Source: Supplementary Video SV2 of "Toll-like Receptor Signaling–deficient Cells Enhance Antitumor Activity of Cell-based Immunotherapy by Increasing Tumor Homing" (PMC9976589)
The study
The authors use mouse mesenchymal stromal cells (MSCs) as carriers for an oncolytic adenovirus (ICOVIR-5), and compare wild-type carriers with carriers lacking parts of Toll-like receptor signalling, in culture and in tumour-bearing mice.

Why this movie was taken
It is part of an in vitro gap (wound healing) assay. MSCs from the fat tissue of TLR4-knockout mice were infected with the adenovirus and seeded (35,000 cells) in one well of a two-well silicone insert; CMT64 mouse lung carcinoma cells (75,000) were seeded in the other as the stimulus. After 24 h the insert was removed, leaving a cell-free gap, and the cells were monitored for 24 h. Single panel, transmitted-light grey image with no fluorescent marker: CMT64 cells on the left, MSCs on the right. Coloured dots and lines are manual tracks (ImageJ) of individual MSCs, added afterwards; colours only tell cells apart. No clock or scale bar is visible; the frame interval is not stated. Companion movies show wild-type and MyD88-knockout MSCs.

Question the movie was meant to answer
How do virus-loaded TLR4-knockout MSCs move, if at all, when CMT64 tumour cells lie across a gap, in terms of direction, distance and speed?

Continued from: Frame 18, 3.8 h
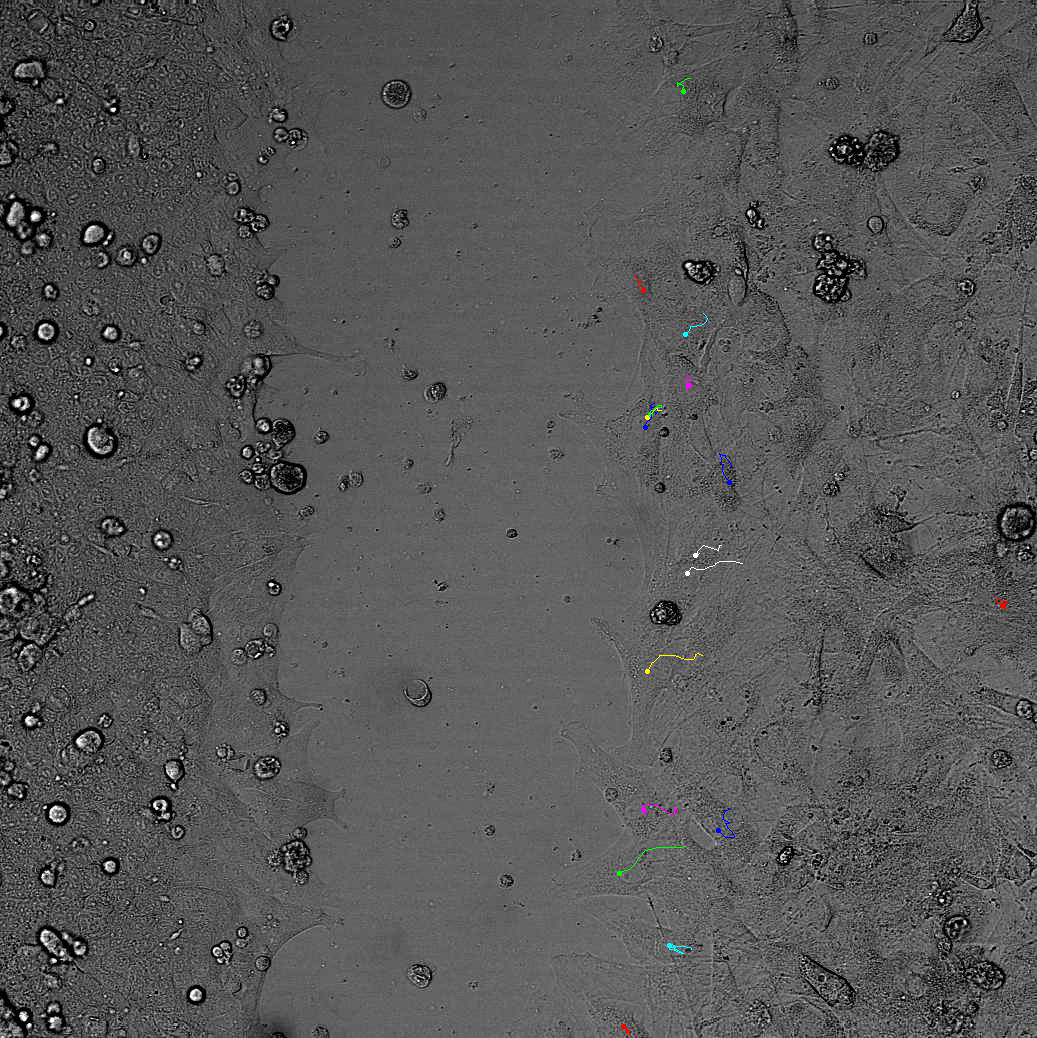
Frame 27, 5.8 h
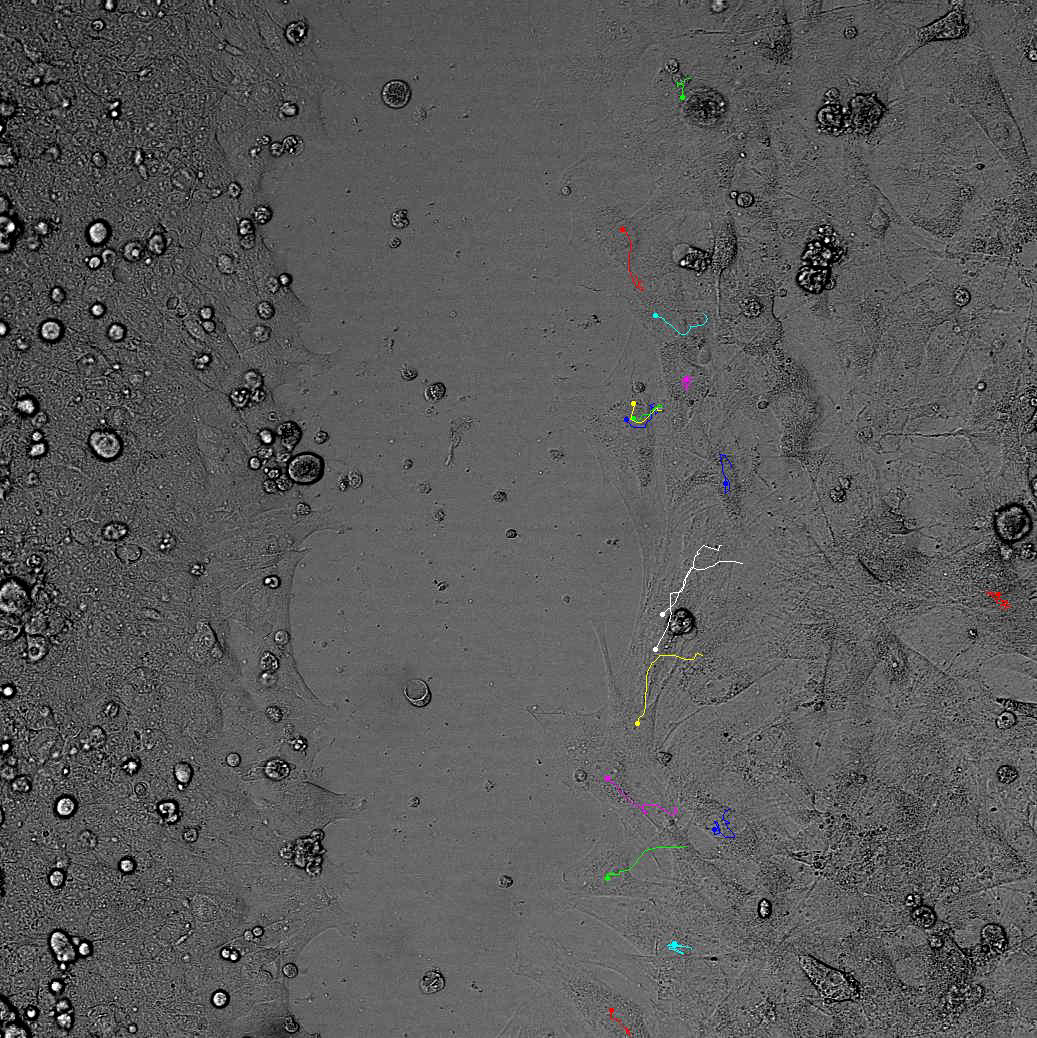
Many TLR4-knockout MSCs keep moving but change direction, travelling along the margin instead of straight toward the tumour. The two tracked cells below the mid-margin and the next one down, earlier a strong gapward mover, turn sharply and slide down the edge, while a cell near the top slides the opposite way. They probably follow taut, edge-parallel neighbours by contact guidance, since long striations line this margin. Such opposed paths weaken the case for a tumour gradient as the dominant cue, without excluding it.

Gapward movement continues in the neighbour just above the broad-lobe cell, whose pointed front now ends in a slender process reaching further out, and in one upper cell. The broad-lobe cell itself, the lower leader until now, soon stalls, so forward runs remain short-lived.

Two MSC-layer cells round into smooth, bright-rimmed spheres at about 4.5 h, then abruptly lose that outline and collapse into flat granular discs, the smaller by about 5.2 h and the larger by 5.6 h. Neither produces daughters or respreads, so swelling and loss of membrane integrity are likelier than mitosis, though no dye reports this.

CMT64 lamellae advance further, so tumour cells contribute to narrowing the gap.

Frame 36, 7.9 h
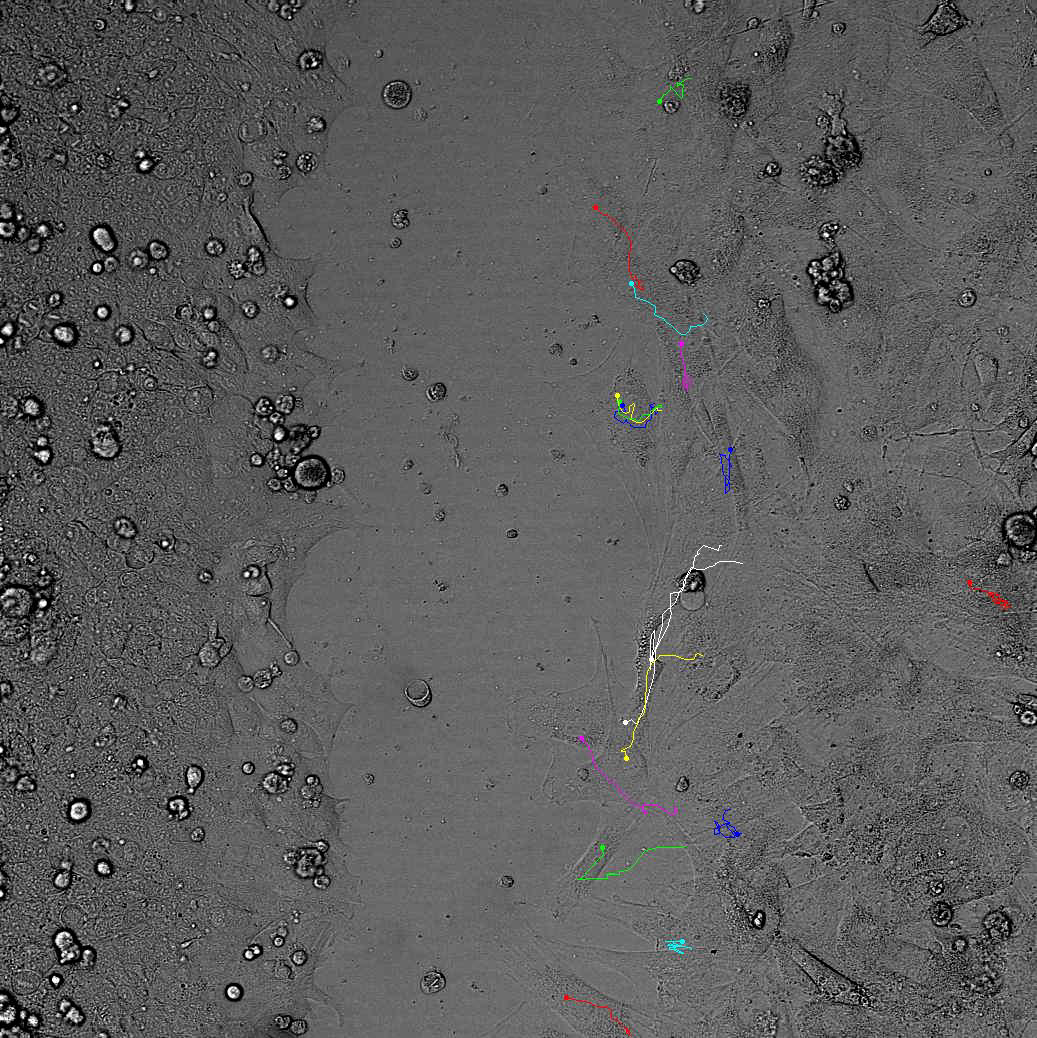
The TLR4-knockout MSCs are spreading along the margin in opposing directions while a subset advances into the gap. Three tracked cells just below mid-margin continue down the edge. In the upper group, two leaders travel diagonally gapward and away from them, and a previously static neighbour starts after about 6.7 h. This divergence supports local guidance by free edge and neighbours over one uniform tumour cue, though a patchy signal remains possible.

The neighbour above the broad-lobe cell advances, its slender process replaced by a wide, taut lamella, probably as actin filled in between maturing adhesions. The bottom tracked cell also moves gapward, and the rear cell slightly. The broad-lobe cell briefly advances, then reverses, so its polarity remains unstable.

The edge MSC that blebbed at 1.3 h now carries a large clear bubble, as expected when a dead cell's membrane fails, and it rides back up the margin while tracked cells beside it travel down, so it is probably carried passively on its neighbours. The two cells that collapsed by 5.8 h stay granular without respreading. CMT64 cells advance unevenly, extending lamellae in places while one spiky process retracts.

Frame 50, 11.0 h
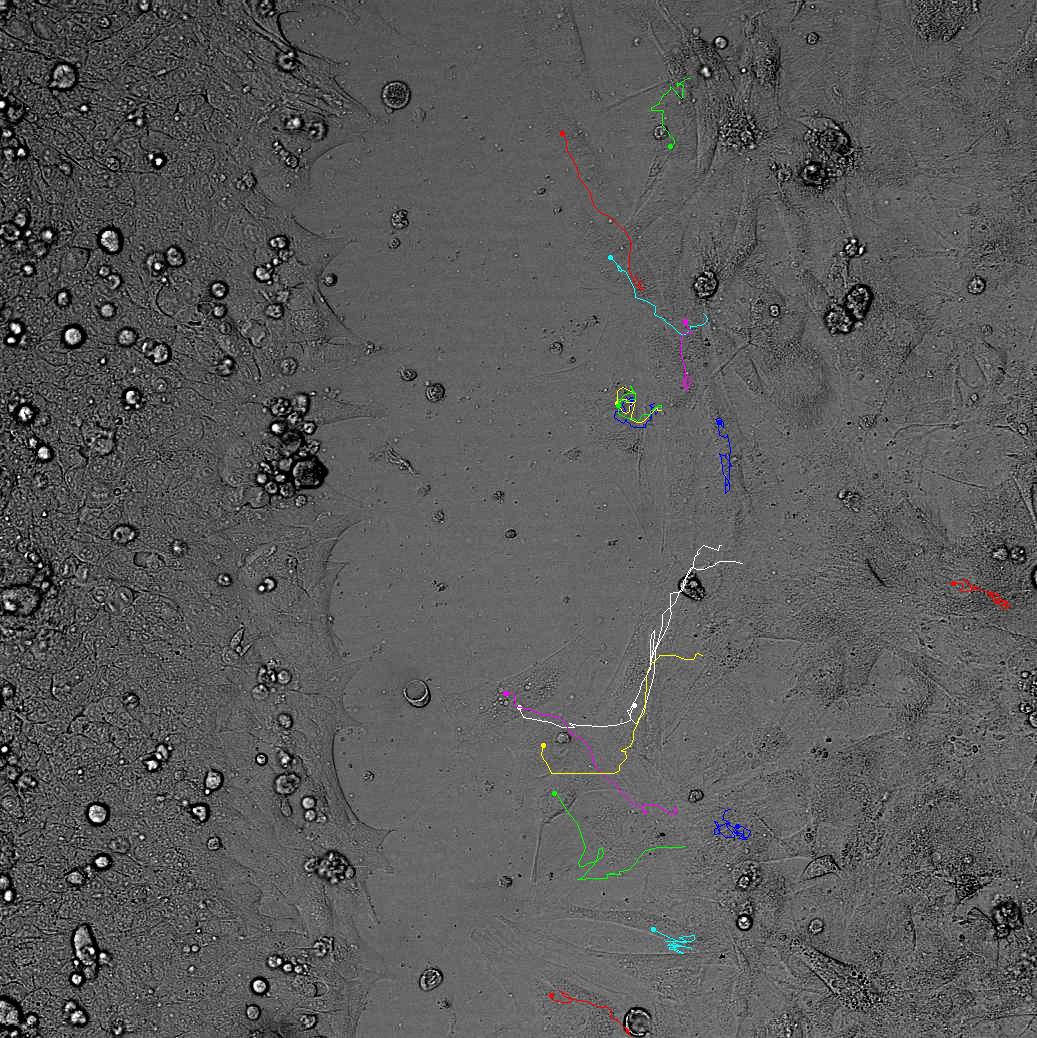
The TLR4-knockout MSCs below the mid-margin have largely turned from sliding along the edge to crossing the gap. Two tracked cells swing sharply gapward, one running mainly until about 9.4 h before slowing, the other continuing until about 10.5 h. The neighbour that extended the pointed process advances until about 10 h, then slows, and the broad-lobe cell repolarizes and moves diagonally after about 9.9 h. All four converge on the same bulge, so followers may be using the leader's traction or matrix, though two markers now lie almost on one granular body, making separate identities uncertain.

This turn partly weakens my earlier emphasis on guidance along the edge. The response remains local: an upper leader keeps travelling diagonally, the mid-margin group circles in place, the topmost cell reverses away from the gap, and the rear cell only creeps gapward.

CMT64 lamellae also advance, narrowing the gap from their side, so tumour attraction and release into open space remain unseparated.

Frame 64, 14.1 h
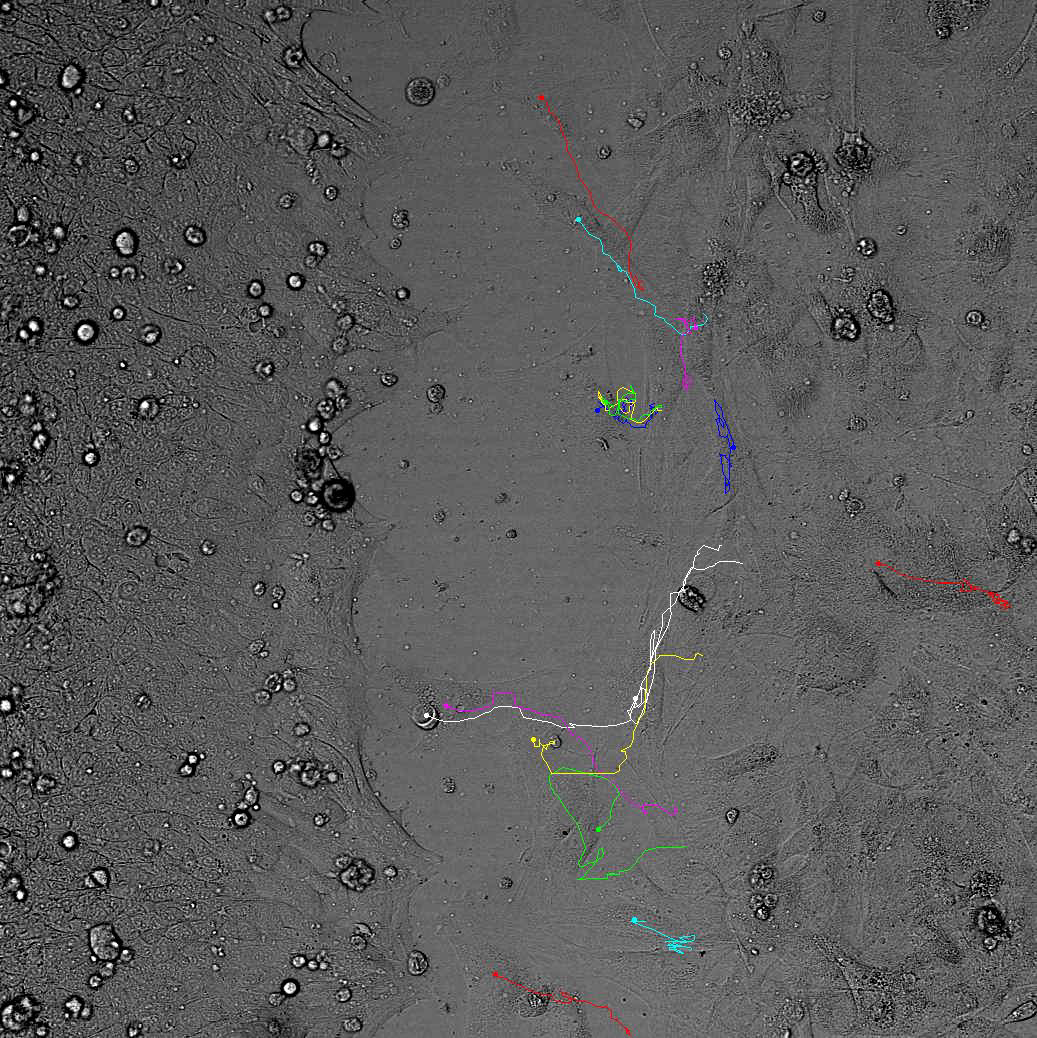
A leading pair of TLR4-knockout MSCs has crossed most of the gap and nearly reached the tumour margin. The cell that extended the pointed process and its close companion creep at first, then travel faster and straighter after about 12.6 h, with a faint, granular body spread ahead of them. A loose rounded body that had lain still in the gap is first drawn toward them by about a tenth of the gap, between about 11.2 and 12.4 h, then carried tumourward as they advance. Their front therefore probably reaches beyond the markers and grips it, since actin flows rearward in a lamella before the body catches up. Tumour signals may strengthen at close range, but one marker ends on that body, making its exact position uncertain.

The followers do not keep pace: one stalls, and the broad-lobe cell loops back toward the MSC sheet, weakening my suggestion that they use the leaders' path. The upper leaders continue diagonally, while the bottom cell advances. The rear cell makes a sudden gapward run between about 12.6 and 13.0 h, so movement does not require a free edge, although nearby cells may have made room.

CMT64 lamellae advance too, carrying their clump of rounded cells forward. Attraction is plausible for the leading pair, but not shared by all carriers.

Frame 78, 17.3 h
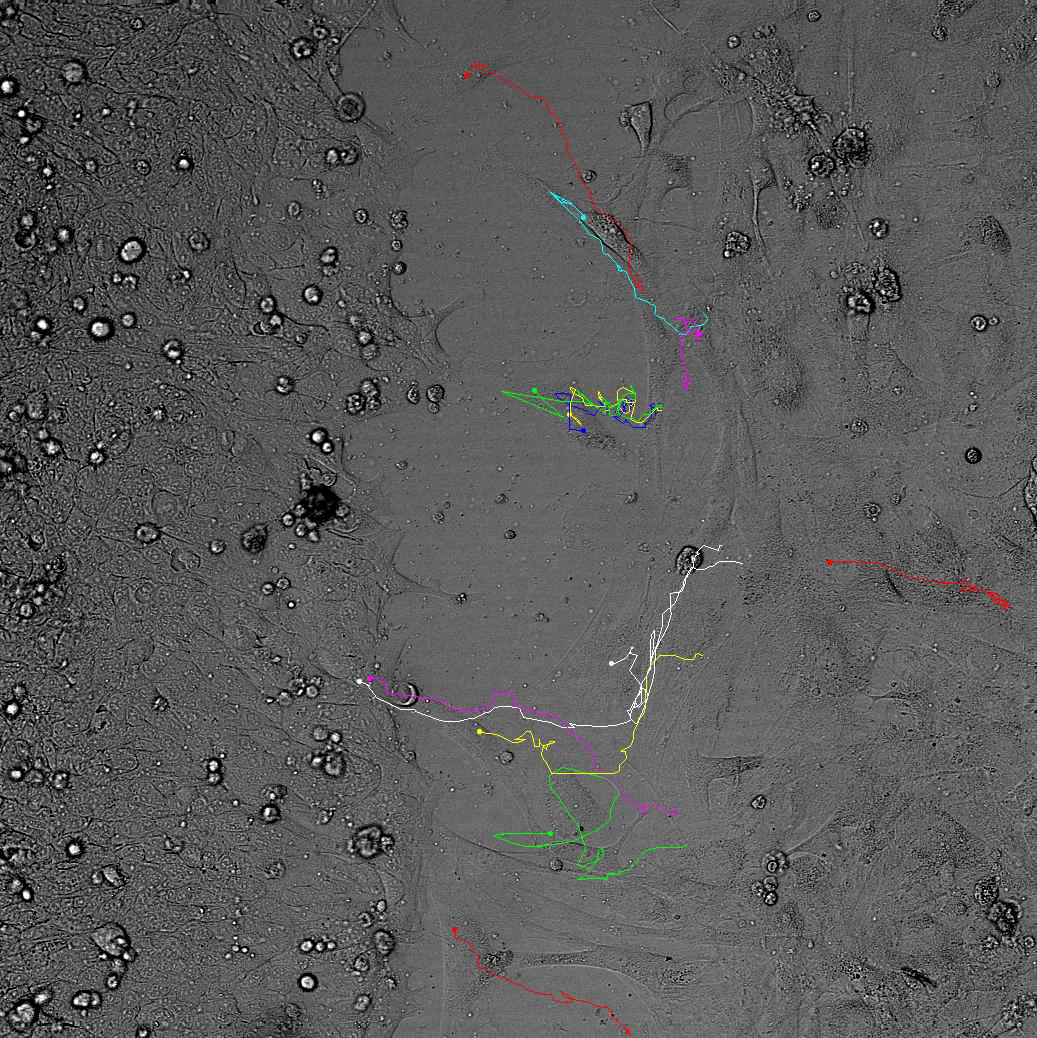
The leading pair of TLR4-knockout MSCs has now reached the CMT64 margin, closing the gap locally and slowing as it arrives. Both markers have moved past the rounded gap body, so they were not tracking it; its slight shift tumourward suggests an MSC may be carrying it. Slowing fits adhesion or contact inhibition, though the overlapping faint edges cannot prove true contact.

Other carriers only partly follow. The stalled follower resumes its gapward run after about 16.1 h, the bottom and rear cells keep advancing, and the mid-margin group moves out, then partly turns back; its abrupt zigzags may reflect uncertain marking of one granular cell. One upper leader draws back into a thick spindle, and the looping lower cell runs out until about 16.1 h, then reverses. Their fronts probably lost adhesion while myosin kept contracting.

CMT64 cells extend two long, tapering arms with taut edges between them. The rear cell's continued run mildly supports attraction, but reversals argue against a strong shared cue.

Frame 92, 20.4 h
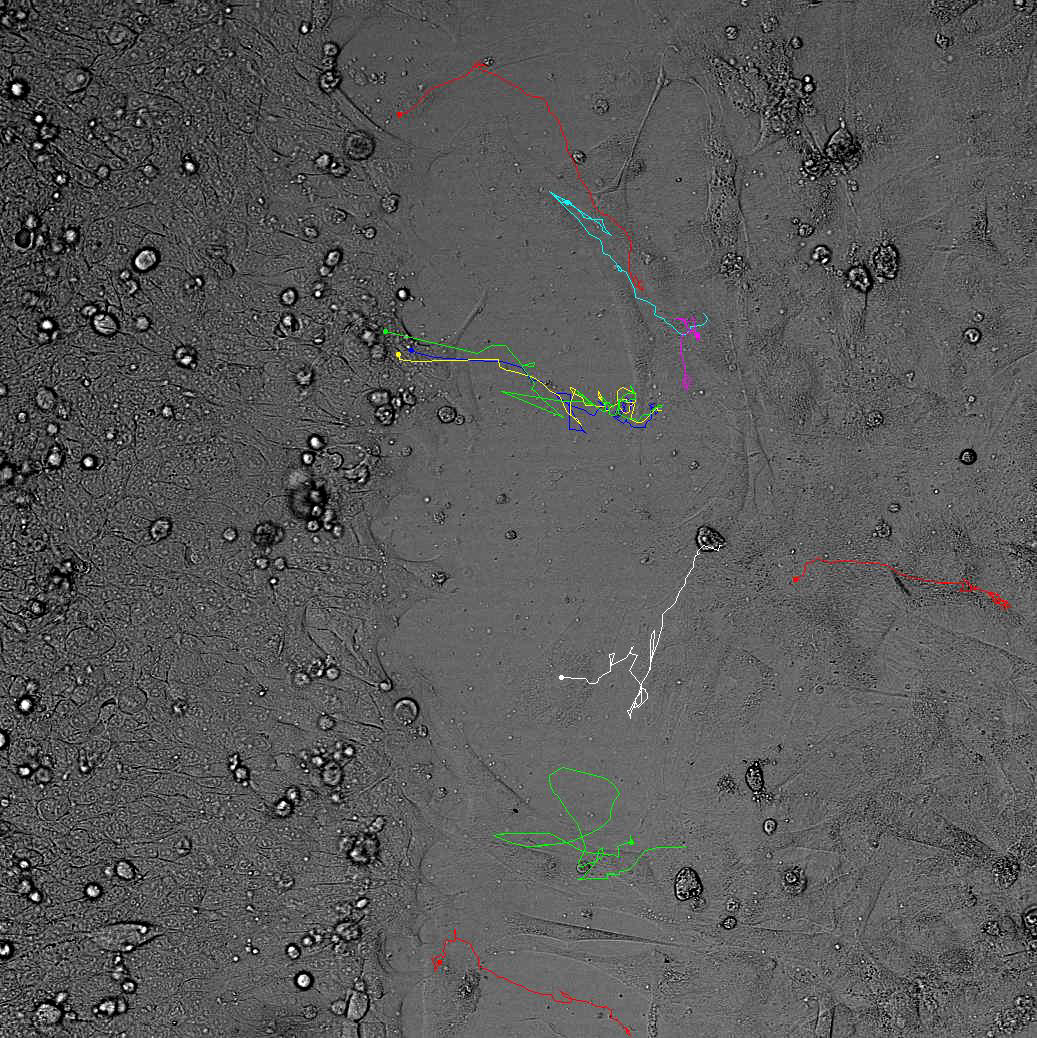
More TLR4-knockout MSCs now complete the crossing. The stalled follower reaches the tumour margin by about 19.3 h. The mid-margin group, after hours of circling, polarizes together, runs fastest between about 19.3 and 20.0 h, then slows at the CMT64 border; one elongated granular body lies under the three near-coincident tracks at 19.5 h, so they may follow fewer than three cells. The upper leader also turns tumourward. Probably one stable front replaced competing protrusions, and such late, similar endings favour attraction more than I allowed at 17.3 h. The follower and leading pair lose their markers after arrival, so tracking ended; their deaths cannot be inferred.

Persistence still varies: the looping cell retreats toward the MSC sheet, the bottom cell turns along the tumour margin, and the rear cell creeps forward. The thick spindle fades out by about 20.0 h, either respread or detached. In the lower MSC sheet, a spread cell collapses abruptly at about 18.8 h and by 19.3 h is a compact core among scattered fragments, so it is dying. Another below it rounds up without daughters, leaving mitosis or death open.

A CMT64 process retracts after about 20.0 h, dragging debris tumourward, consistent with adhesion and myosin pulling. Much of the gap remains open.

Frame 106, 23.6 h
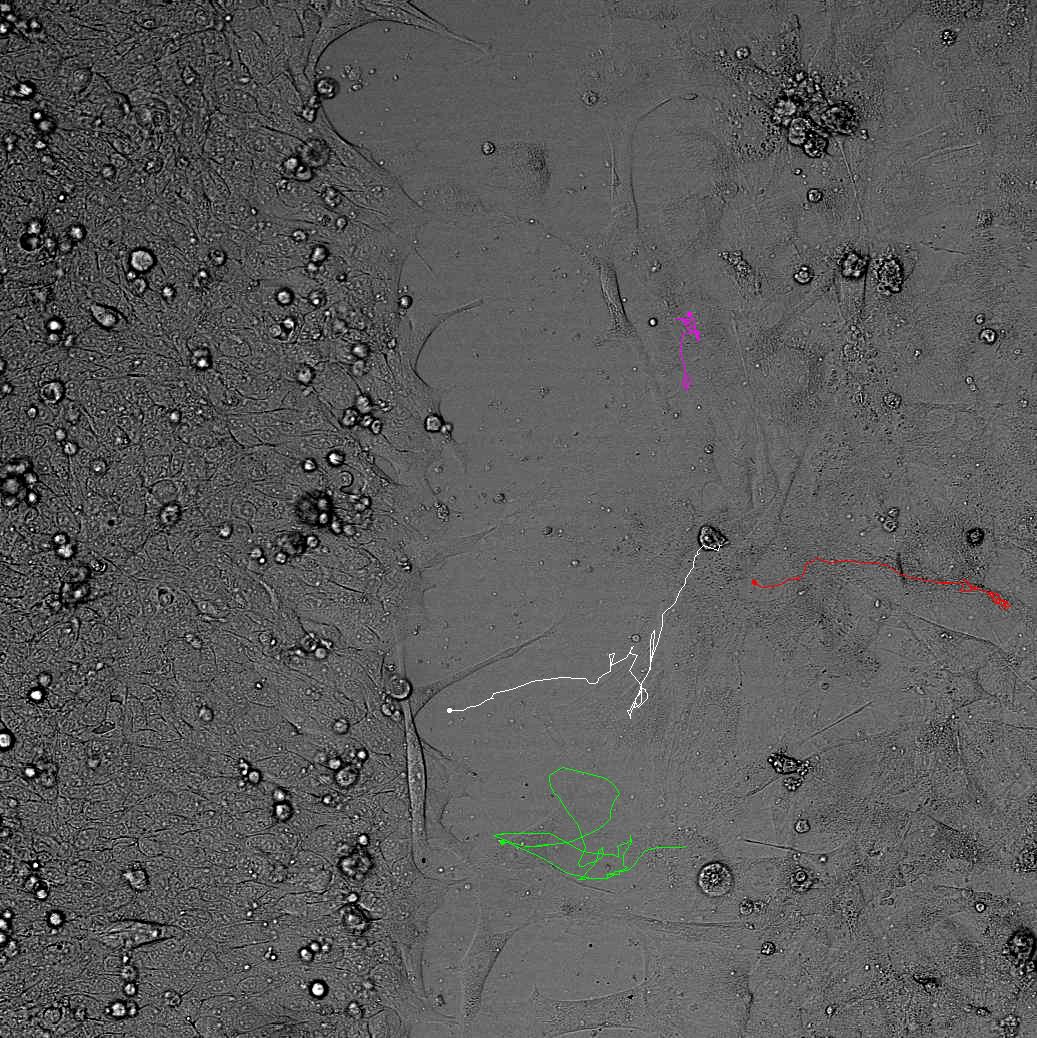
The TLR4-knockout MSCs are ending the assay with more crossings. The upper leader crawls steadily to the CMT64 border by about 22.4 h, and the bottom cell, after following the tumour margin, turns into it by about 22.0 h before its tracking ends. An MSC that had slid down the edge and zigzagged now runs almost straight, nearly to the tumour margin, probably because one stable lamellipodium has replaced competing fronts. The looping cell, retreating at 20.4 h, turns tumourward again, and the rear cell creeps closer. The last marked mid-margin MSC barely moves once at the border, consistent with adhesion or contact inhibition.

Another upper leader retreats until about 22.4 h, and a thick spindle later lies nearby, possibly the same cell contracting.

The rounded lower MSC stays round for over three hours, enlarges and produces no daughters, making death by swelling likelier than mitosis. Slender cells now stretch along and out from the tumour border, but could be CMT64 or MSCs.

TLR4 is therefore not required for crossing. Repeated tumourward turns suggest attraction, but without a tumour-free control, free space remains an alternative.

